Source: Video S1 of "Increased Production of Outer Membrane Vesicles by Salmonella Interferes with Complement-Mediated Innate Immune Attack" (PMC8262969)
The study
The authors use deletion mutants and plasmids in Salmonella enterica serovar Typhimurium to test how certain outer membrane proteins affect OMV production, survival in serum and interaction of OMVs with complement components, including the complement inhibitor Factor H.

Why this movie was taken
It is one of a set of nanoparticle tracking analysis (NTA) recordings. Purified OMVs came from a flagella-negative quadruple mutant (ΔpagC Δrck ΔompX ΔpgtE) carrying the empty plasmid pRS1, the control for matching strains expressing PagC or Rck. OMVs were incubated with purified human Factor H, washed, then labelled with anti-Factor H and an Alexa Fluor 488 secondary antibody, and analysed on a ZetaView instrument. This movie is the scatter mode: bright spots on black are light scattered by particles in suspension, whether or not labelled; companion movies show fluorescence mode. Single greyscale panel; no living cells are filmed. Frame interval, scale and duration are not given.

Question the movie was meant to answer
How many OMVs in total are detected by scattered light in this control sample, as the reference for the number detected by Factor H fluorescence?

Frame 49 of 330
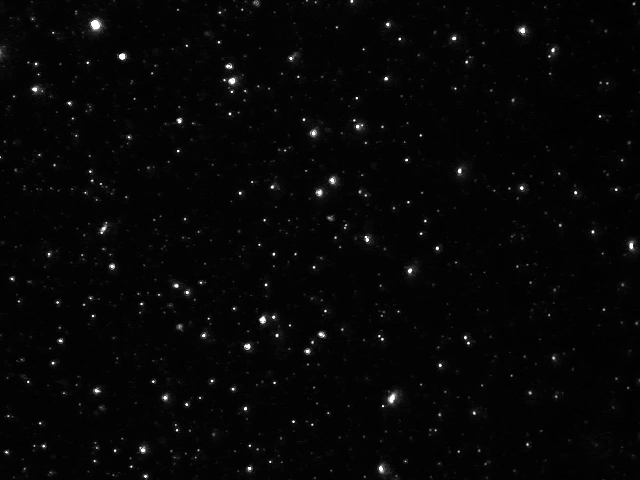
Purified *Salmonella* outer membrane vesicles hang in suspension, well dispersed but very uneven in how strongly they scatter light. Each OMV is a closed bubble of outer membrane, typically tens to a few hundred nanometres across, that pinched off a bacterium carrying its LPS, outer membrane proteins and some periplasm. With no metabolism or motors, a vesicle moves only by Brownian motion and fluid drift, and NTA derives its size from that diffusion. A first volume, with about a third fewer clear scatterers, filled frames 1-30; the present one replaced it at 31. In both, the population creeps up and slightly right, with a single larger step the same way at 16 and 46.

In other work, Rck binds Factor H, the host protein that restrains the alternative complement pathway (PMC3213152), so a vesicle bearing Rck could carry this inhibitor too, whereas the protease PgtE cleaves Factor H (PMC4319491). These vesicles come from a parent lacking PagC, Rck, OmpX and PgtE, with only empty plasmid, so they should report background Factor H binding. The missing flagella remove a common contaminant of OMV preparations.

The frame holds hundreds of separate scatterers, mostly faint points with a few dozen bright ones, so the sample is particle-rich. Because scatter rises very steeply with diameter, the bright minority are probably large vesicles or clusters, including the few elongated or touching spots, though focal depth also alters brightness. Protein aggregates or antibody complexes would scatter as well. This is the total-particle reference; scatter cannot reveal which vesicles hold Factor H.

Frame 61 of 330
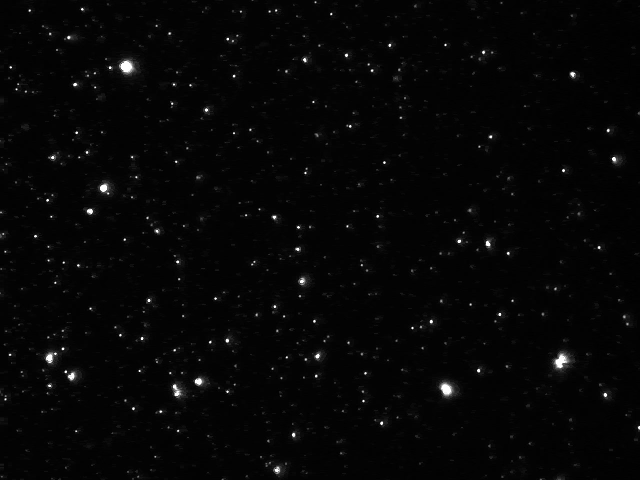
The vesicles stay passively suspended for most of this interval, then a different set fills the view. Until the last step the same OMVs can be followed individually: they keep their neighbours and creep together slightly upward and to the right, with only small independent displacements. Shared motion is fluid drift, which NTA must subtract; the independent jitter is the Brownian part that carries size information.

Several bright scatterers flare and dim while barely moving. Irregular vesicle clusters turning in the beam would do this, as would movement through the focal depth, so the brightest spots need not be single large OMVs.

By the current frame no earlier constellation is recognisable, just as at frame 31. Diffusion could not rearrange everything so abruptly; the instrument probably stepped to another cell position, its third, as ZetaView does to sample more volume. Faint particles look smeared sideways, but they did so after the earlier breaks too, whether the set was replaced or only shifted, so this is more likely a recording artefact than flow. Hundreds of scatterers of similarly mixed brightness remain, so this is new sampling rather than vesicle loss, and says nothing about Factor H binding.

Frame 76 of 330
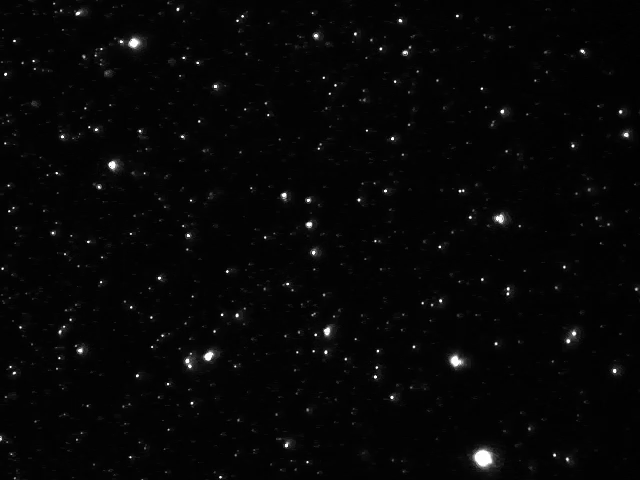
The OMVs remain passive, drifting slowly as a population through frame 75 and then landing further along the same path, up and slightly right, in a single step at 76. That one step equals about 20 frames of the preceding drift, in the same direction. Widely spaced scatterers keep their relative positions, so this is the same volume moved bodily, not another sampling position. The particles' independent displacements grow in the step as well, to about what 20 frames of diffusion would give. A burst of flow would carry particles without scattering them further, so an unrecorded pause in the filming is the better explanation. In other work ZetaView blocks can be 15 frames long (PMC8508895), which would place a break here.

The brightest scatterers change strongly against this shared movement. The ragged one on the right develops stripes beside it, then appears as two smaller adjacent points. This supports a multi-particle assembly turning or changing depth, perhaps clustered OMVs; two OMVs separating is possible but not shown. One scatter count may therefore hide several vesicles.

A very bright particle shows near the lower edge from frame 70 and moves left, against the population. Particle abundance looks similar, with no clear vesicle loss.

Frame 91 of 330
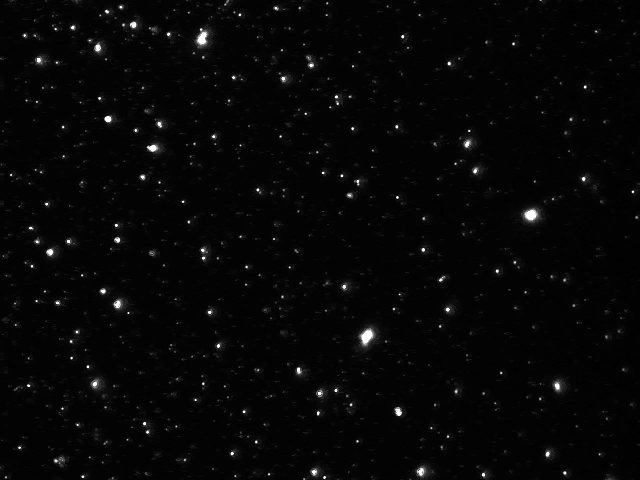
The same vesicles drift up and slightly right until the instrument apparently moves to a fourth volume. Through frame 89 the OMVs keep their neighbours; at frame 91 no constellation matches, even after a bulk shift. This new set comes 30 frames after the last one, fitting the 11 cell positions that ZetaView commonly scans (PMC11080698) across 330 frames. Abundance looks broadly similar, so it is fresh sampling for the total count, not vesicle loss.

Before the step, the brightest scatterer near the lower edge moves steadily leftward while its neighbours rise and go right. It moved left at a similar rate before frame 76 and lay proportionately further left after that break. Brownian motion, weakest for large particles, would not give such steady travel; probably it lies at another depth in a different flow. A single drift correction would not suit it.

The pair on the right, which I thought might be separating, stays close as its upper member flares, favouring a persistent association or two co-drifting particles. The bright particle to its left becomes two-lobed, suggesting a turning cluster, though focus could contribute.

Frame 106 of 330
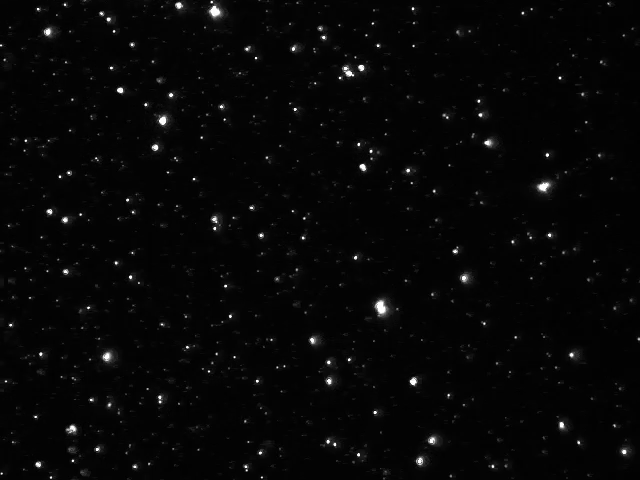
The OMVs in this fourth volume are still carried passively, with vesicles leaving past the top edge and others arriving from below. Through frame 105 they creep up and slightly right, keeping their neighbours; at 106 one step carries them further than the preceding dozen frames did. Particles far apart in the field move almost equally, so fluid moved them.

The same kind of step came at the same point, after 15 frames, in each earlier volume. That regularity, and a step again worth about 20 frames of drift in the drift's own direction, favour ordinary drift during a pause between recording cycles. If so, the vesicles did not move faster, and tracks linked across the gap would distort diffusion-based size.

The brightest scatterer below centre changes from elongated to compact, lobed and finally two-lobed, and the bright one to its right also becomes lobed. Repeated shape changes without visible separation suggest clusters turning in the beam, although focus could contribute. If these are clustered OMVs, scatter counts slightly underestimate vesicle number. Abundance looks broadly unchanged.

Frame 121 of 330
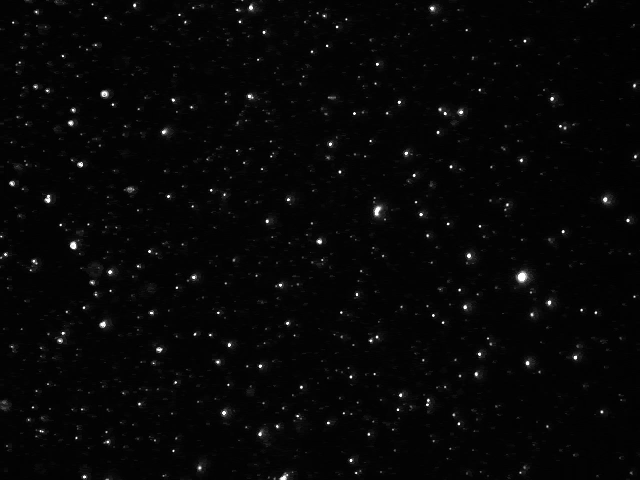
The OMVs in the fourth volume drift slowly and together, up and slightly right, through frame 119, and then a fifth volume replaces them. No constellation carries over to frame 121. This is the fourth replacement at a 30-frame spacing, strengthening the stepped-sampling reading. No second jump follows the one at frame 106, which fits a single pause midway through each position.

The brightest scatterer below centre stays one unit while its outline changes from two-lobed to compact to three-lobed. Smaller neighbours flare and dim, some repeatedly, while barely leaving their places. Such reversible flicker fits irregular clusters tumbling by rotational Brownian motion better than steady travel through focus. Light scattered by adjoining vesicles can also interfere, so I would not read each lobe as one OMV.

The new volume again holds hundreds of mostly faint particles but fewer very bright ones, probably because large vesicles or clusters are sparse and vary by position. Pooling positions therefore matters for this total-particle reference.

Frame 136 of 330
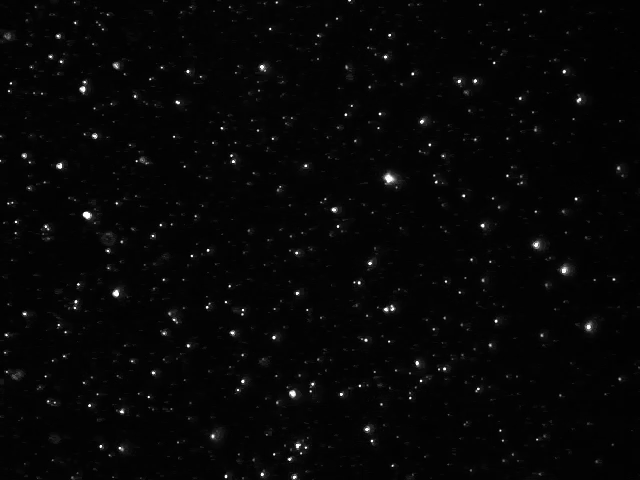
The OMVs in this fifth volume are carried as one passive population, creeping up and slightly right through frame 135, then appearing much further along the same path at 136 with their neighbours intact. This is the fifth such jump, again 15 frames into a position, so a recording pause explains it far better than a burst of flow.

Scatter from individual particles is less stable than their positions. The brightest one on the right dims sharply by frame 123 and then partly recovers. The cluster right of centre alternates between two-lobed and compact without coming apart. Meanwhile an out-of-focus ring on the left keeps its form, suggesting that at least this particle barely changes depth. That favours tumbling, probably of irregular vesicle clusters, over focus as the main cause of flicker.

One particle above centre behaves differently. It brightens steadily from about 127 to 135, becoming one of the brightest, while travelling right roughly three times faster than its neighbours, and is no longer evident after the pause. A steady rise with its own course suits travel through another depth and flow layer better than tumbling. Either way, weakly scattering particles could cross the detection threshold intermittently without any vesicle forming or bursting.

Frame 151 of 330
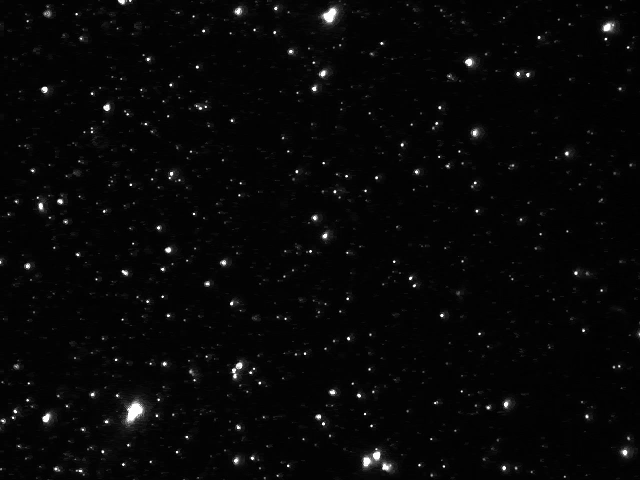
The OMVs of the fifth volume keep creeping up and slightly right with their neighbours through frame 149, without another jump, and by frame 151 a sixth volume has replaced them, again on the 30-frame schedule. Before that, a modest scatterer in the upper left flares at frame 139 and fades by 141, and the brightest one dims by 149. The out-of-focus ring keeps its diameter while its brightness becomes lopsided, so changing scatter at near-constant depth, as in tumbling, remains the better explanation for such flicker.

The new volume has several scatterers far brighter than most OMVs: a large irregular one at lower left, a lobed one near the top and a tight group of three at the bottom edge. They are probably vesicle clusters. Pelleting can aggregate vesicles (PMC6459479), and bivalent antibodies could bridge them, but scatter cannot identify either cause. Each cluster may be counted as one particle, and its glare can hide faint OMVs nearby. The fifth volume had few such giants though about as many particles overall, which shows how unevenly these rare ones are sampled.

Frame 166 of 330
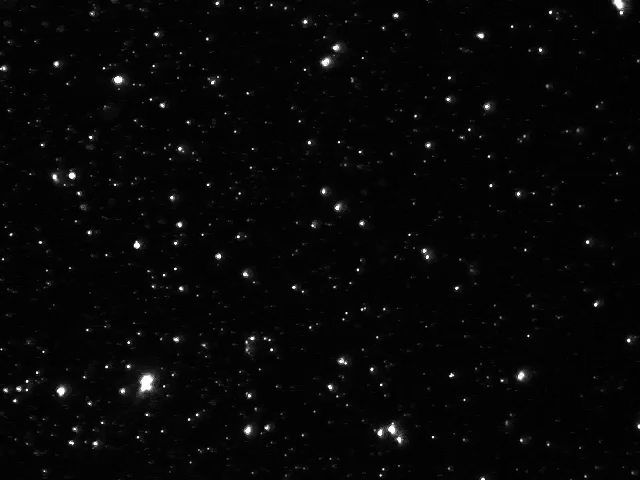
The OMVs of the sixth volume stay passive, creeping up and slightly right with their neighbours intact through frame 163, then lying about twice as far again along that path by 166. This is the sixth mid-position jump in a row, so a recording pause remains the simplest cause. The lobed scatterer at the top flares at 153, dims at 156, brightens again at 163, then drifts out past the edge.

The largest scatterer, at lower left, changes from elongated to compact to three-lobed and then two-lobed without shedding visible pieces. That fits an irregular vesicle aggregate tumbling, though saturation and interference blur its true outline.

The bright trio near the bottom travels together, but its spacing shifts slightly and its left member dims. I called it a probable cluster too readily: the three could be a loose or turning assembly, or simply unattached neighbours carried by the same fluid. Abundance shows no clear change.

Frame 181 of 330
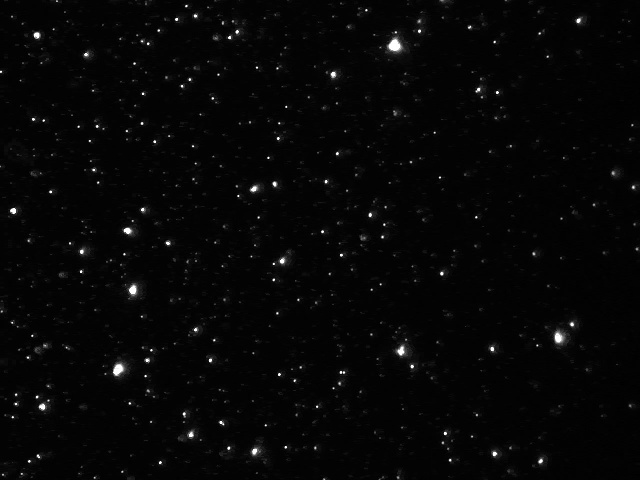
The OMVs of the sixth volume stay passive, creeping up and slightly right with their neighbours through frame 179, and a seventh volume replaces them by 181. This is the sixth replacement on the 30-frame schedule, with again no jump in the second half of a position.

The largest scatterer goes from two-lobed to a four-pointed star, then elongated, then a broad round disc at 179, all without shedding visible pieces. It need not change its build to do this: an irregular vesicle aggregate tumbling in the beam scatters differently at each angle, and interference and saturation redraw its outline. Its apparent width therefore says little about real size.

In the trio near the bottom, the lower-right member stays smaller after 166, while the two bright ones keep nearly the same spacing and orientation. That weakens a freely turning assembly and favours separate neighbours sharing the flow. The new volume holds several bright scatterers among many faint ones, with abundance broadly similar.

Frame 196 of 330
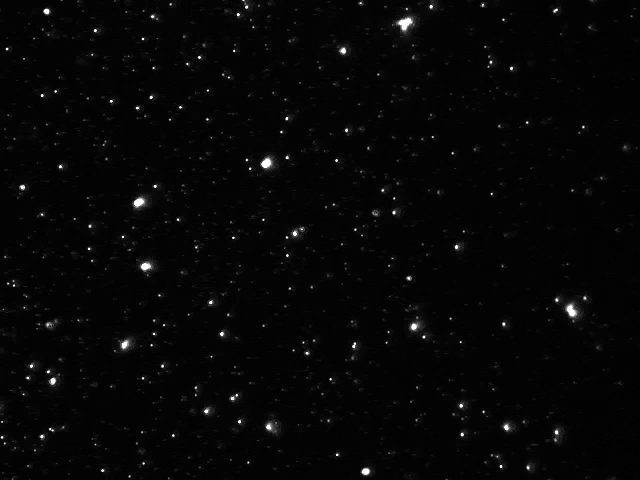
The OMVs of the seventh volume are still carried passively. They creep up and slightly right through frame 193, then lie roughly three times as far along that path by 196, with their neighbours intact. This seventh mid-position jump again fits a recording pause. A bright scatterer has entered past the bottom edge, so the shared displacement exchanges a few particles without changing abundance clearly.

The bright particle at lower left moves rightward less than the one above it, so their spacing changes by a few diffusion lengths at most. Independent Brownian motion could account for that, or its brightest part may shift as it turns, because it also dims at 186, recovers by 189 and dims again; a slightly different flow layer is possible but not needed. Meanwhile the top scatterer goes from compact to three-lobed, and one left of centre brightens markedly by 196. These opposite changes within one volume argue against a shift in illumination or focus common to all particles, and again suggest individual irregular clusters tumbling.

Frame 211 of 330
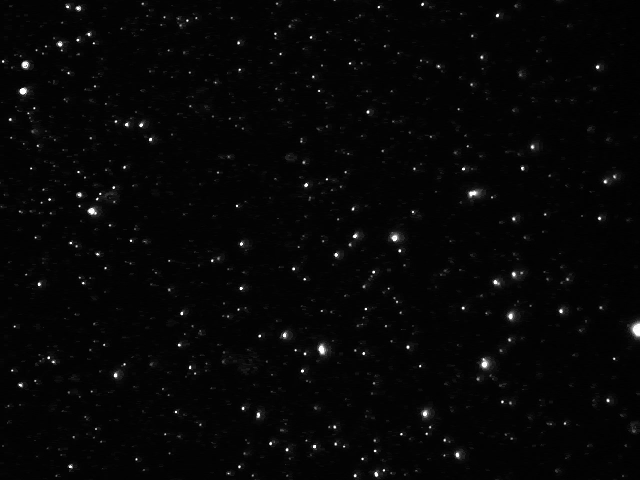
The OMVs of the seventh volume keep drifting slowly up and slightly right, neighbours intact, through frame 209, and by 211 the seventh scheduled replacement has brought in an eighth volume.

The bright particle at lower left now moves nearly in step with the one above it, so its earlier lag needs no separate flow layer; diffusion or turning is enough. It still flares at 199, fades by 203 and recovers by 209, while the lobed particle at far right dims and returns on its own timing. The bright scatterer near the bottom edge stays compact and steady in the same flow, as a rounder particle would, although saturation could hide its flicker. That contrast again points to tumbling of irregular particles, probably OMV clusters.

Scatterer abundance in the new volume is broadly similar, with one very bright particle at its right edge.

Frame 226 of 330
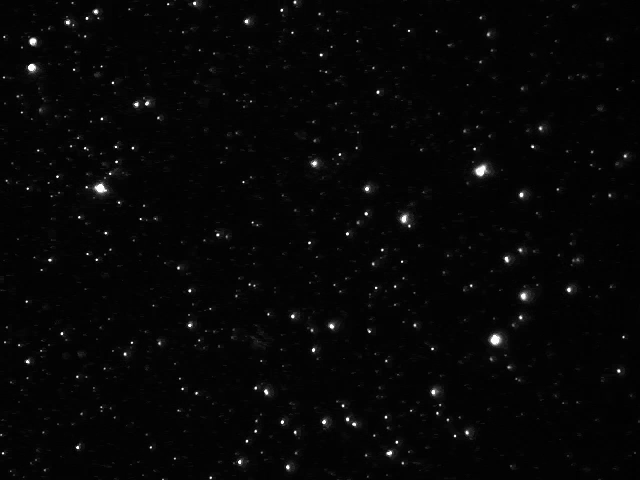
The OMVs of the eighth volume are carried as a passive population. They creep up and slightly right through frame 223, then move about twice as far again along that path by 226, the eighth mid-position jump in a row. The very bright particle at the right edge stays visible through 223 and has been carried out of view by 226, so its loss reflects transport, not a vesicle breaking up.

Small local differences accompany the jump. Two neighbours in the upper left keep nearly constant spacing through 223, then lie noticeably closer together at 226. Particles diffusing independently through an unrecorded pause would do this more readily than a brief burst of uniform flow, though turning could also shift an apparent centre.

The bright scatterer at lower right narrows and dims around 219–221 and is round and brilliant by 226, while the round pair at upper left stays comparatively steady. Tumbling, probably of clustered OMVs, still fits best. Overall abundance shows no clear change.

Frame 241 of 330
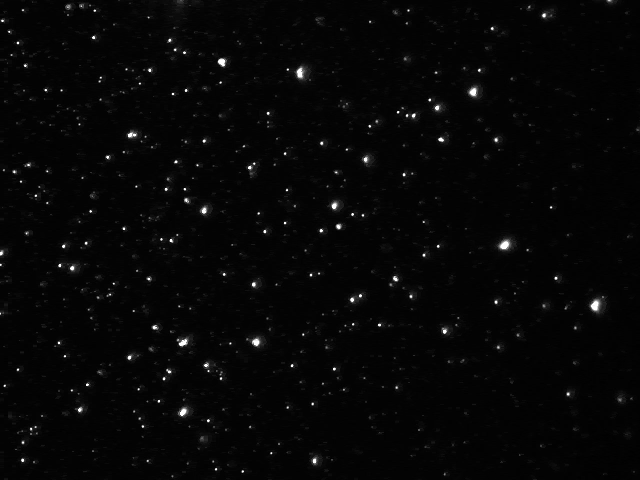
The OMVs of the eighth volume stay passive, creeping up and slightly right with their neighbours intact through frame 239. By 241 a ninth volume has replaced them, on the same 30-frame schedule. No second jump precedes the replacement, again fitting one pause per position.

Scatter changes much faster than position. The scatterer at lower right that was brilliant at 226 shrinks to a faint, elongated spot by 229 and only partly recovers, while one near the centre dims, elongates and then brightens by 239. I called the round pair at upper left comparatively steady, but its upper member fades by 239 while the lower stays bright, so a round outline does not guarantee stable scatter. Tumbling of irregular OMV clusters remains likely, though small changes in depth could contribute.

The new volume again holds hundreds of scatterers. Faint ones are scarcer toward the lower right, but every earlier volume was also thinner toward the right, so uneven detection across the field is likelier than fewer OMVs, and this is no evidence of vesicle loss.

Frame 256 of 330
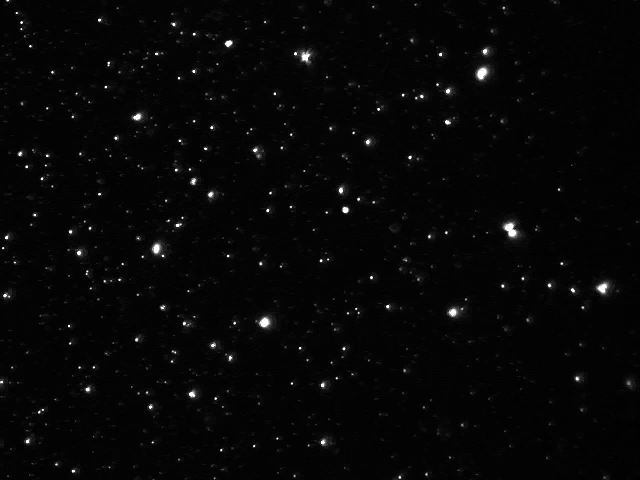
The OMVs of the ninth volume are still carried passively. They creep up and slightly right through frame 253, then lie about three times as far along that path by 256, the ninth mid-position jump. Three small neighbours in the upper right keep nearly fixed spacing before the jump, but the leftmost then lies farther from the other two. Small vesicles diffuse fastest, so independent Brownian motion during an unrecorded pause would do this, whereas uniform flow would not.

The lobed scatterer at lower left dims at 246, recovers by 249 and is only faint points by 256, so a cluster can slip below easy detection without breaking up. The bright one at right flares at 243, shrinks, then turns two-lobed at 256, which could be tumbling or two OMVs separating. A new bright particle at left has no equally bright predecessor at 253; it may have turned, diffused into better focus, or been carried in from outside the focal depth. Abundance shows no clear change.

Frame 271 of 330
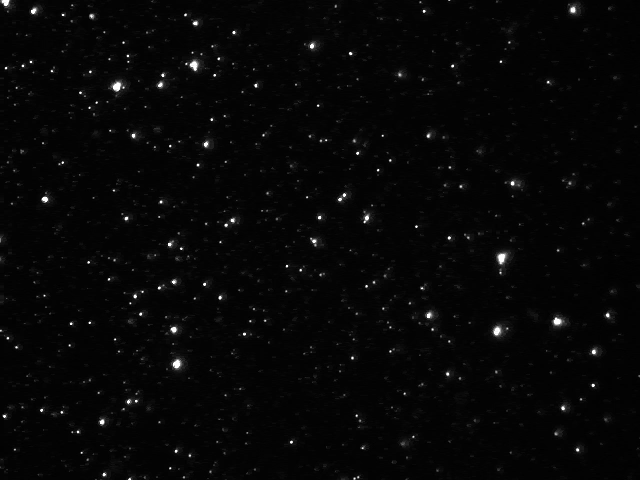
The OMVs of the ninth volume stay passive, creeping up and slightly right through frame 269 until the ninth scheduled replacement brings in a tenth volume by 271.

The bright scatterer at right, which at 256 might have been two OMVs separating, stays one unit: two-lobed, then small at 259, round and brilliant at 263, narrow at 266 and brilliant again at 269. That reversal argues against separation and favours a turning cluster. At lower left, what appears to be the lobed scatterer reduced to faint points at 256 is bright and lobed again by 269, supporting lost visibility rather than break-up.

The bright particle that appeared at left drifts steadily rightward without rising with its neighbours, and fades progressively by 269. That suits a change of depth in a different flow better than tumbling in place; the steady movers near frames 70–90 and 127–135 behaved similarly.

Faint scatterers thin out toward the right in this as in every earlier volume. A shortage tied to the field rather than the sample suggests uneven detection, which would lower the total count slightly.

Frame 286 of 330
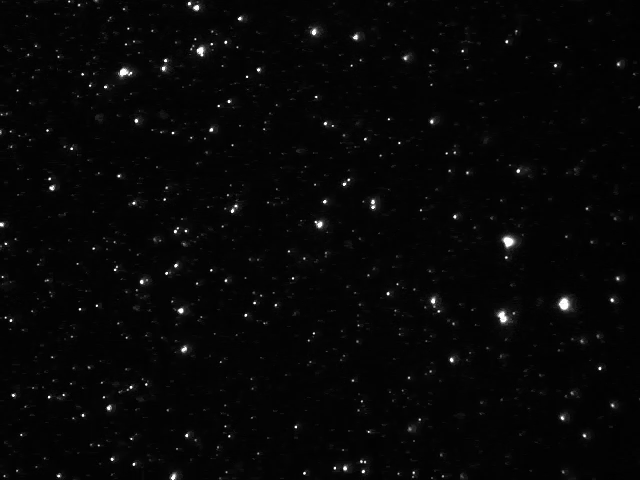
The OMVs of the tenth volume remain passive, creeping up and slightly right through frame 283 and lying about twice as far again along that path by 286. This is the tenth mid-position jump, and their neighbours stay largely intact. The bright particle at upper right leaves past the top edge while others enter from below, so transport exchanges particles without clearly changing abundance.

The three brightest scatterers at right flicker on separate schedules. The largest shrinks at 281, elongates at 283 and is wedge-shaped again by 286; the rightmost dims at 273 and 279 but flares at 276 and 286; the third fades, then returns two-lobed. Their independence again favours irregular clusters tumbling over a shared illumination change.

An out-of-focus ring below them shows at 273, is not evident from 276 to 281, and reappears faintly nearby at 283. If it is one particle, its similar size suggests similar depth, so rotation could have made it flash. Such particles could be counted intermittently.

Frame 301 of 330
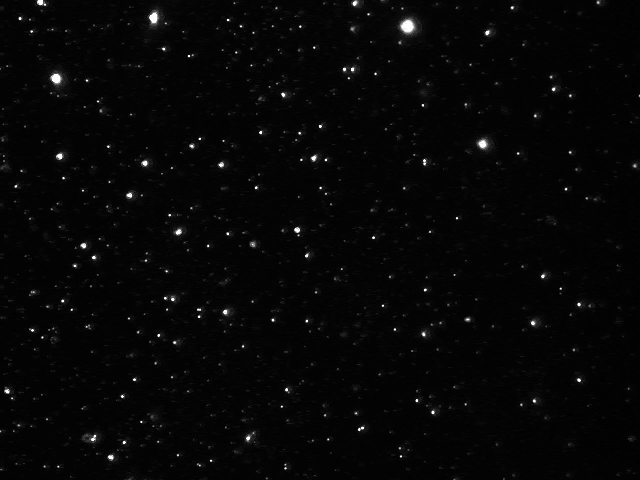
The OMVs of the tenth volume stay passive, creeping up and slightly right with their neighbours intact through frame 299, until the tenth scheduled replacement brings in an eleventh volume by 301. No second jump precedes it.

The out-of-focus ring now looks much more like one flashing particle: it shines strongly at 289 and again at 294, almost vanishes between and just after, and returns at 299. The flash at 289 is nearly gone in the frame before and the frame after. It keeps a similar diameter and rises with its neighbours. Nearly constant depth with changing scatter favours rotation, probably of an irregular OMV cluster or other aggregate. Such a particle can disappear from the scatter count from one frame to the next without bursting.

The two-lobed scatterer near the centre appears merged at 289, two-lobed again at 291 and merged at 293. That reversal favours a turning pair over lasting fusion or separation, though two close neighbours could blur together as either one flares.

The new volume shows broadly similar abundance, with faint particles again sparser toward the right. This recurrence further supports uneven detection.

